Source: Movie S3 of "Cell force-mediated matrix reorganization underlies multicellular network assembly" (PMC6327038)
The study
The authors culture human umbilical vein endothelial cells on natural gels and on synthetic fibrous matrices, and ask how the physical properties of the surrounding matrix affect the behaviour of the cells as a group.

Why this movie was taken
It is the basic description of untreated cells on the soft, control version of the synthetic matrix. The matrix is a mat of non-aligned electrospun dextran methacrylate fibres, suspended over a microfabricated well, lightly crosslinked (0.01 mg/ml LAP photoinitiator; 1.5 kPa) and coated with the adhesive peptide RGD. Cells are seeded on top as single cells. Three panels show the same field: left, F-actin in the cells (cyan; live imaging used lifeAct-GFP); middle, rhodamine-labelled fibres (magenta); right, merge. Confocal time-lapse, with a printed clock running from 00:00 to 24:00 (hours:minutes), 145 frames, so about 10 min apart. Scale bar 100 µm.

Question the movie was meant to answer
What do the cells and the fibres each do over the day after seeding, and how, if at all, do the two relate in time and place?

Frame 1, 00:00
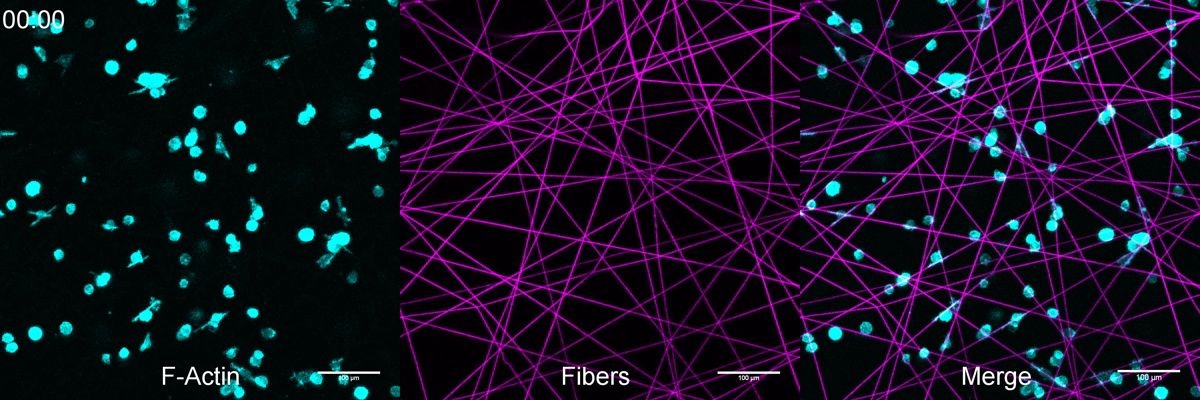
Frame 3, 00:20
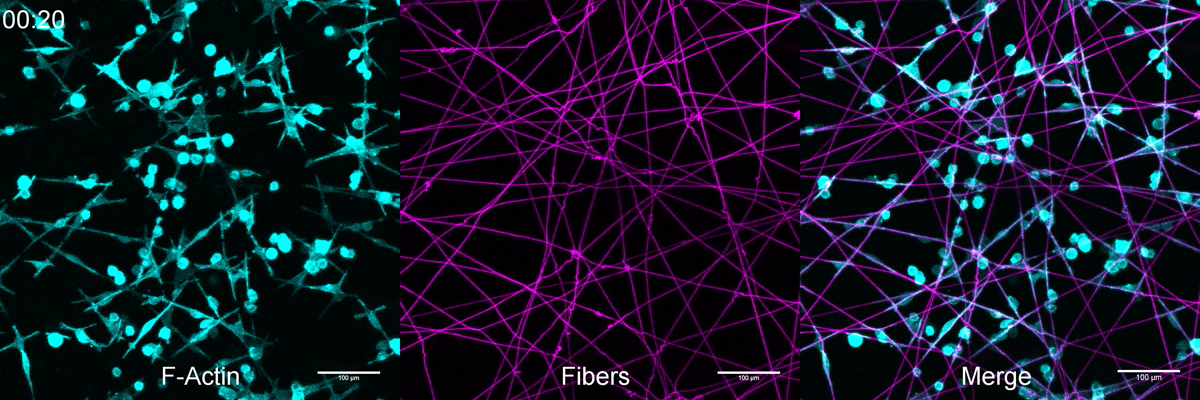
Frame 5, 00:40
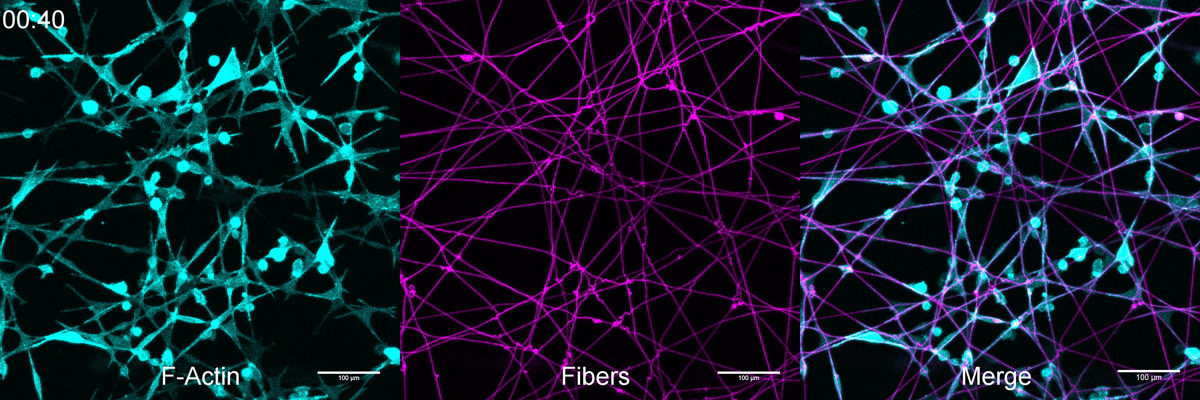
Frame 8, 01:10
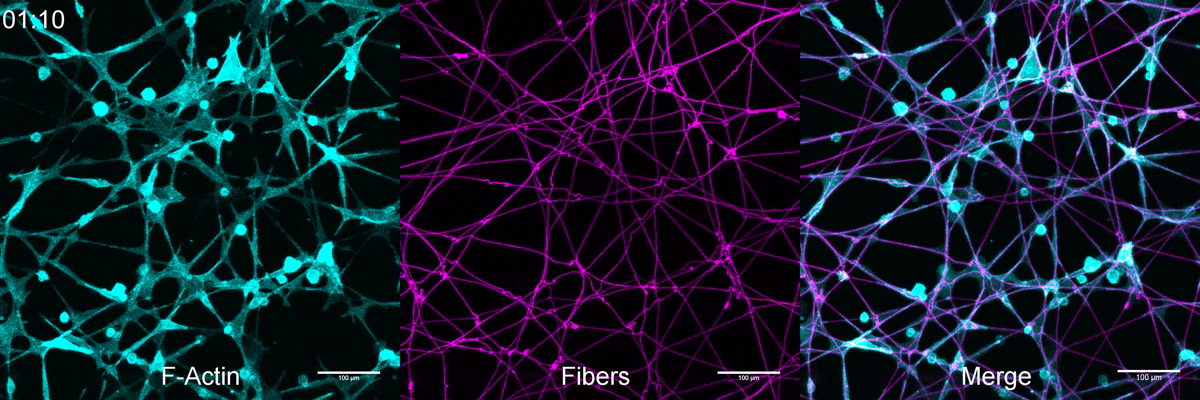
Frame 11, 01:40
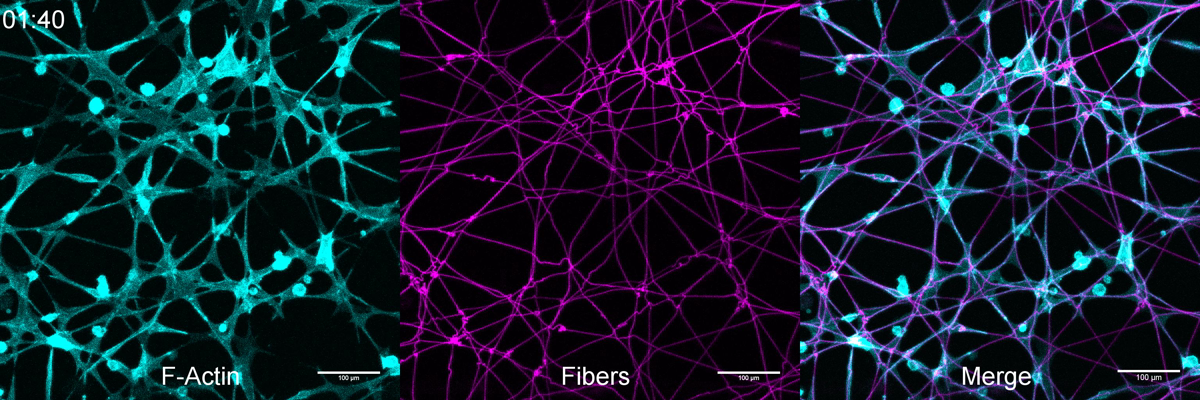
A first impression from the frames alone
The mat changes from straight fibres that cross into a foam-like mesh of curved, probably bundled strands with three-way nodes. Seen: at 00:00 long straight fibres cross freely as X-shaped crossings. Within hours, and clearly by 24:00, much of the field is polygons and rounded cells of fibre whose strands often meet as Y-shaped nodes, with fewer separate fibres across the openings. The notes follow local crimping and nodes, but not this change of topology. Inference: cells may pull crossing fibres together and zip them, so that line tension, as in a foam, sets the geometry. Local nodes reopen, but the overall topology shows no return to straight crossings, so two processes may coexist: reversible crimping and longer-lasting zipping.

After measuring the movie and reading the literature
Straight fibre mat becomes bundled, curved, forked mesh
As vessel-lining cells spread on one soft mat of straight fibres, crossings give way to three-way forks around rounded holes, and curved strands bow towards the cells (244 of 299 measurements), which fits cells pulling and bundling the fibres and does not fit a simple foam with equal tension in every strand.

First, what could not be tested: nothing in these movies separates cell tension from other causes, no independent soft field is available (S4 repeats S3), intensity does not prove bundling, and lysis is one printed image pair.

The observation stands. The mat starts as long straight fibres that cross. Three-way to four-way nodes rise from 0.46-0.61 in the first four frames to 1.48-2.34 in 19 of 19 frames between 15 and 24 h; the stiff mat stays at 0.62-0.90 and random straight lines give 0.38-0.79. The rise survives all nine settings, and dimming or blur cannot produce it. Straight-through crossings fall from 93% to about a third of four-way nodes, and loops halve in number. It is not a steady climb: the ratio falls back after 16 h.

That strands are bundled is likely but indirect. Intensity becomes more uneven between strands, yet the stem of a fork carries only about 0.7 of its branches and this drifts slightly down.

The foam inference is narrowed. Only 1 of 148 late nodes has three angles near 120°, against 81% of 376 in simulated equal-tension foams. Forks are acute, although shallow crossings contribute: forks wider than 60° are 58/148 late, 9/79 early and 1/256 in straight lines. A balance of unequal tensions is not excluded.

Curvature has a direction. On bowed strands actin is brighter on the convex side in 244 of 299 measurements from 12 frames of one field; with the actin image mirrored, flipped or turned it is 135-146 of 299. The stiff mat shows the same for its fewer bowed strands, 60 of 82, and nearly straight strands lean the same way, 688 of 1,189. So the rule seems to belong to cells on fibres, not to the soft mat. It fits sheet tension pulling on a tensed edge, known for cells between adhesions; that cause is inferred. Cell cover leads nodes and loops in time.

The paper already reports lateral bundling, fewer and larger pores (Fig S7, caption only; the figure would not open), need for actomyosin, and limited recovery after lysis. In Fig 2c, by eye, some arcs and clumps remain while dense strands split. In the movie some forks splay while neighbours persist. Two separate processes are not shown.

Zippering with coarsening is known in axon networks and traction-driven fibre merging in collagen. What is left is modest: node counts, fork angles and arc direction in one soft and one stiff field. Next: repeat on the n >= 8 fields behind Fig S7 and image one field through lysis, predicting that arcs straighten at once and forks open mainly where cells sat.

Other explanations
1. Foam with equal line tension in all strands: 0.03. Angle test with positive control: all three angles in 100-140° in 81% of 376 simulated foam nodes, but 1/148 late soft nodes in one frame set and 2% of 203 in another. The test does NOT exclude a network in force balance with unequal tensions, as unequal bundles would give; that is untested. Part of the acuteness is unresolved shallow crossings (straight-line median fork 38°, late soft 55°).
2. Fibre-fibre adhesion does the zipping, cells only start it: 0.15. For: acute forks, some bundles last hours, partial persistence after lysis. Against: in Fig 2c dense strands under cells split into separate fibres after lysis (by eye, one pair).
3. Imaging artefact as main cause: 0.04. It sets a floor (straight-line images up to 0.79) but late soft frames are all 1.48 or more.
4. Two distinct processes, reversible crimping plus lasting zipping: cannot tell. Mixed splaying and persistence are seen, but no node was tracked through time, and a continuum fits too.

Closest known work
Nearest: PMC6327038 (source, opened): bundling, pore coarsening, limited recovery. Left as new: Y/X counts, fork angles with foam control, arc direction with scrambled-actin control.
PMC5478281 (opened by search terms): axon networks coarsen by zippering, compared there with 2D foam coarsening though with different forces; mean zipper angle 51.2°. Same: acute forks, length loss, zipping and unzipping. Differs: axons carry tension and adhesion themselves. The similar angle here is not evidence of the same balance, as my angles include crossings.
PMC8391736 (opened by terms): inward arcs from surface against line tension (Laplace law). Same geometry; there cell actin between fixed adhesions, here a shared fibre strand.
PMC5635002 (opened by terms): cell traction makes irreversible collagen bundles; model with sliding and merging. Differs: no node or arc counts in the passages read.
PMC6414652, PMC6472805, PMC11244807: abstracts only, not opened.

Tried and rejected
Intensity as a bundle count: inconclusive, stem ratio drifts down and total fibre signal halves. Fork-above-40° count as clean evidence: weakened, straight-line images give 12 per frame. Equal-tension foam: rejected; unequal-tension balance not tested. S4 as replicate: rejected. Arc side as a soft-mat-only feature: rejected, stiff 60/82. My first draft left out the stiff arcs, cited the best 8 h frame (28/29; all three are 74/83) and called the bias of straight strands little; corrected here. A check crashed and was fixed in a check. Fig 2c not available as pixels to scripts (a check listed nothing). Movies S1, S2 (beads in Matrigel, no fibres) not opened.

